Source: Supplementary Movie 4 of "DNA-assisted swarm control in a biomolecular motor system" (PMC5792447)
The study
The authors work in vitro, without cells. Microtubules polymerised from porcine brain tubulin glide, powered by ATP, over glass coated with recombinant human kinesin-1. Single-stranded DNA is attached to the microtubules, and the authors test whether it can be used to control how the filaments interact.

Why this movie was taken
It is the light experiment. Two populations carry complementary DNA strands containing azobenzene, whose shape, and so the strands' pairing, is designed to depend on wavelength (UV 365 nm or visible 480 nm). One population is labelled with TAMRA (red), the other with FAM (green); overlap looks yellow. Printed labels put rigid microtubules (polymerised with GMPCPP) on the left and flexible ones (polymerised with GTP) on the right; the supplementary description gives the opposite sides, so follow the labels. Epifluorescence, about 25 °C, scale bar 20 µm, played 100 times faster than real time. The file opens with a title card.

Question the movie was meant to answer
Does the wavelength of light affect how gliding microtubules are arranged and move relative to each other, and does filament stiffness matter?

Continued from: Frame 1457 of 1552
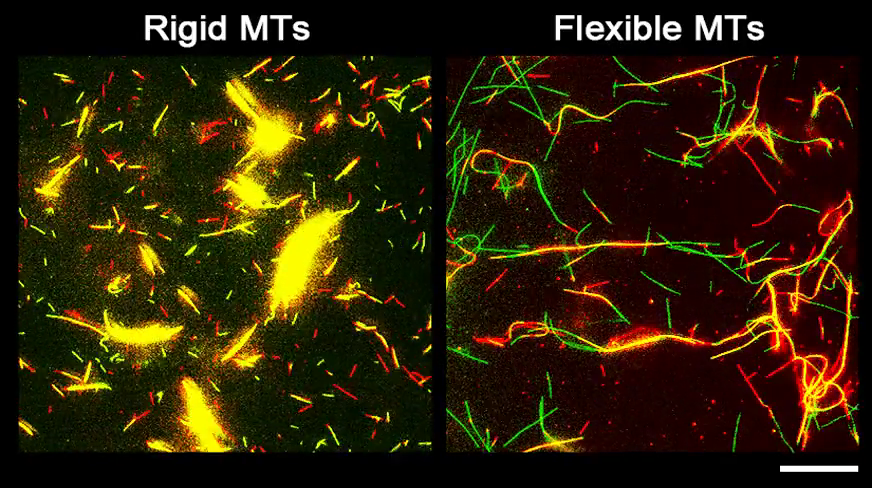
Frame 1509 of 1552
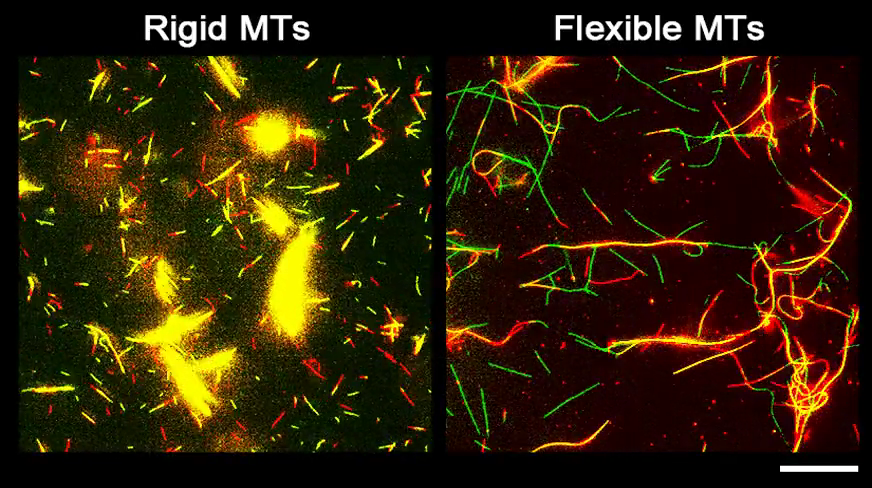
Kinesins bring separate rigid bundles together, and contact is now building a larger branched assembly. One thick TAMRA–FAM bundle glides roughly 10 µm along its axis into the side of the crescent, while the slender bundle that had lined up with the largest mass veers away, compacts with a small clump and meets the same cluster. Two small bundles also merge nearby. Whether the big junction is DNA-linked or merely touching is uncertain, since the glow hides its interior. Release continues alongside capture: the crescent's recently joined tail splits off and splays, and the projecting arm of another mass separates, so that attachment was temporary.

Among flexible filaments, a long winding mixed bundle loses its continuity and the broad loop opens into angled segments, yet the tight coil persists. Motor tension can therefore probably pull linked paths apart even during this visible-light segment, leaving loops as transient arrangements rather than stable endpoints.

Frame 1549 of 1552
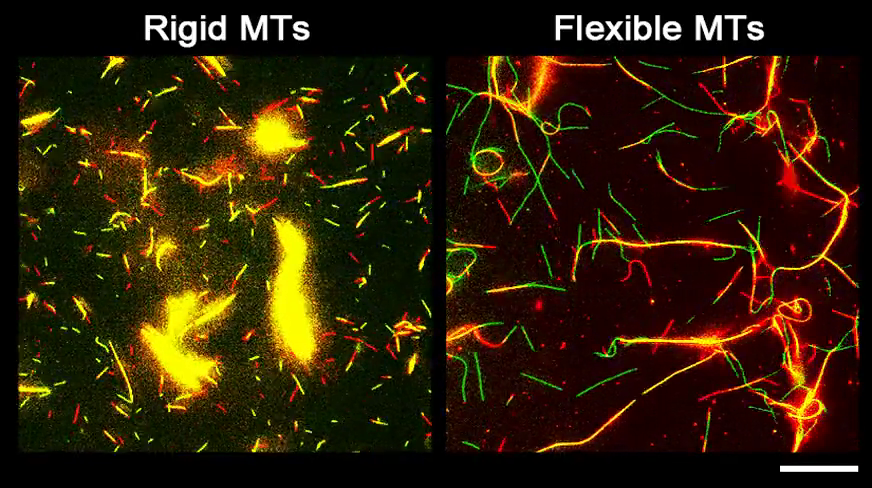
Rigid bundles fuse into fewer, more compact bodies while kinesins keep pushing them. A short TAMRA–FAM bundle meets the tip of a thick one and the gap closes, giving one bent mass about 36 µm long. The join then holds, so crosslinks probably now span it. Nearby, a small bundle runs into the branched cluster. Much of it appears to be absorbed, while a curved remnant stays behind. The cluster then draws in and its arms swing, but it does not straighten, probably because motors pull misaligned parts in different directions.

Among flexible filaments, a nearly closed curl draws in its loose strand and rounds into a mixed ring about 8 µm across, while an existing loop at a network junction persists and winds a small coil inside itself. The coil I called persistent collapses into a knot, so it was transient too.

Overall, visible light repeatedly accompanies larger associations and stiffness biases their form, though bundling after UV cards, unseen transitions and differences in length and density limit both conclusions.

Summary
Surface-fixed kinesin-1 uses ATP to drive microtubules into collisions, while complementary azobenzene-DNA can link TAMRA- and FAM-labelled filaments. After the first UV card (frame 201), rigid filaments were mostly separate, but mixed bundles grew by 341. After visible light (451–589), rigid filaments formed larger gliding bundles, and flexible ones a closed ring whose filaments circulated about a quarter turn. After the second UV card (701), these large bundles and loops were gone, yet association resumed by 841. Visible light was again followed by many thick rigid bundles and an almost closed flexible loop (949), which became a continuous oval by 1053. The third UV card gave a third dispersal (1156), with modest regrowth by 1297. In the final visible-light segment (1409–1549), rigid bundles glided, exchanged members and fused into a mass about 36 µm long, while flexible loops formed and came apart. Crosslinks therefore seem to hold groups together, while motors both assemble and tear them. Times are frame numbers because no clock is shown.

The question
The movie answers partly. Visible light was followed by larger mixed groups in all three cycles (589, 949, 1409), and dispersal after UV in cycles 2 and 3 (701, 1156) supports reversible linkage. However, each card hides the transition, fields may differ, and bundles grew during every UV segment (201–341, 701–841, 1156–1297), so light is not shown as a clean on/off switch. Cohesive gliding is clear for rigid bundles (589, 1053, 1457). Stiffness appears to affect form: rigid filaments made mainly thick, elongated bundles, and flexible ones winding paths and loops (949, 1053, 1549). Circulation was resolved in one flexible ring (451–589), less clearly elsewhere. Differing length and density prevent assigning these shapes to stiffness alone; in related DNA-linked swarms, shortening flexible microtubules changed circular motion to translational (PMC6079095).

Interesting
First, association resumed during all three UV segments, most weakly in the third. FAM excitation might return cis-azobenzene to trans, or some bundling may not need DNA. I am confident of the regrowth, but not of its cause. Testing could vary FAM exposure, image with TAMRA alone, and use non-complementary strands.

Second, a small rigid ring formed and opened by 589, and a tiny, mainly FAM-labelled ring about 2 µm across lay among rigid filaments throughout 949–1054. Curling may therefore not require flexible filaments or pairing between populations; pinned tips, defects or filament twist could contribute. I am confident of the rings, not of their cause. Tracking single-label, DNA-free GMPCPP filaments at several motor densities would test this.

Third, in the final flexible field, many free filaments are FAM-only while bundles are mixed or TAMRA-rich (1549). Usable TAMRA-side strands may be limiting, though unequal contrast could hide dim TAMRA singles, so confidence is low. Swapping dyes and varying population ratios and DNA labelling would test it.

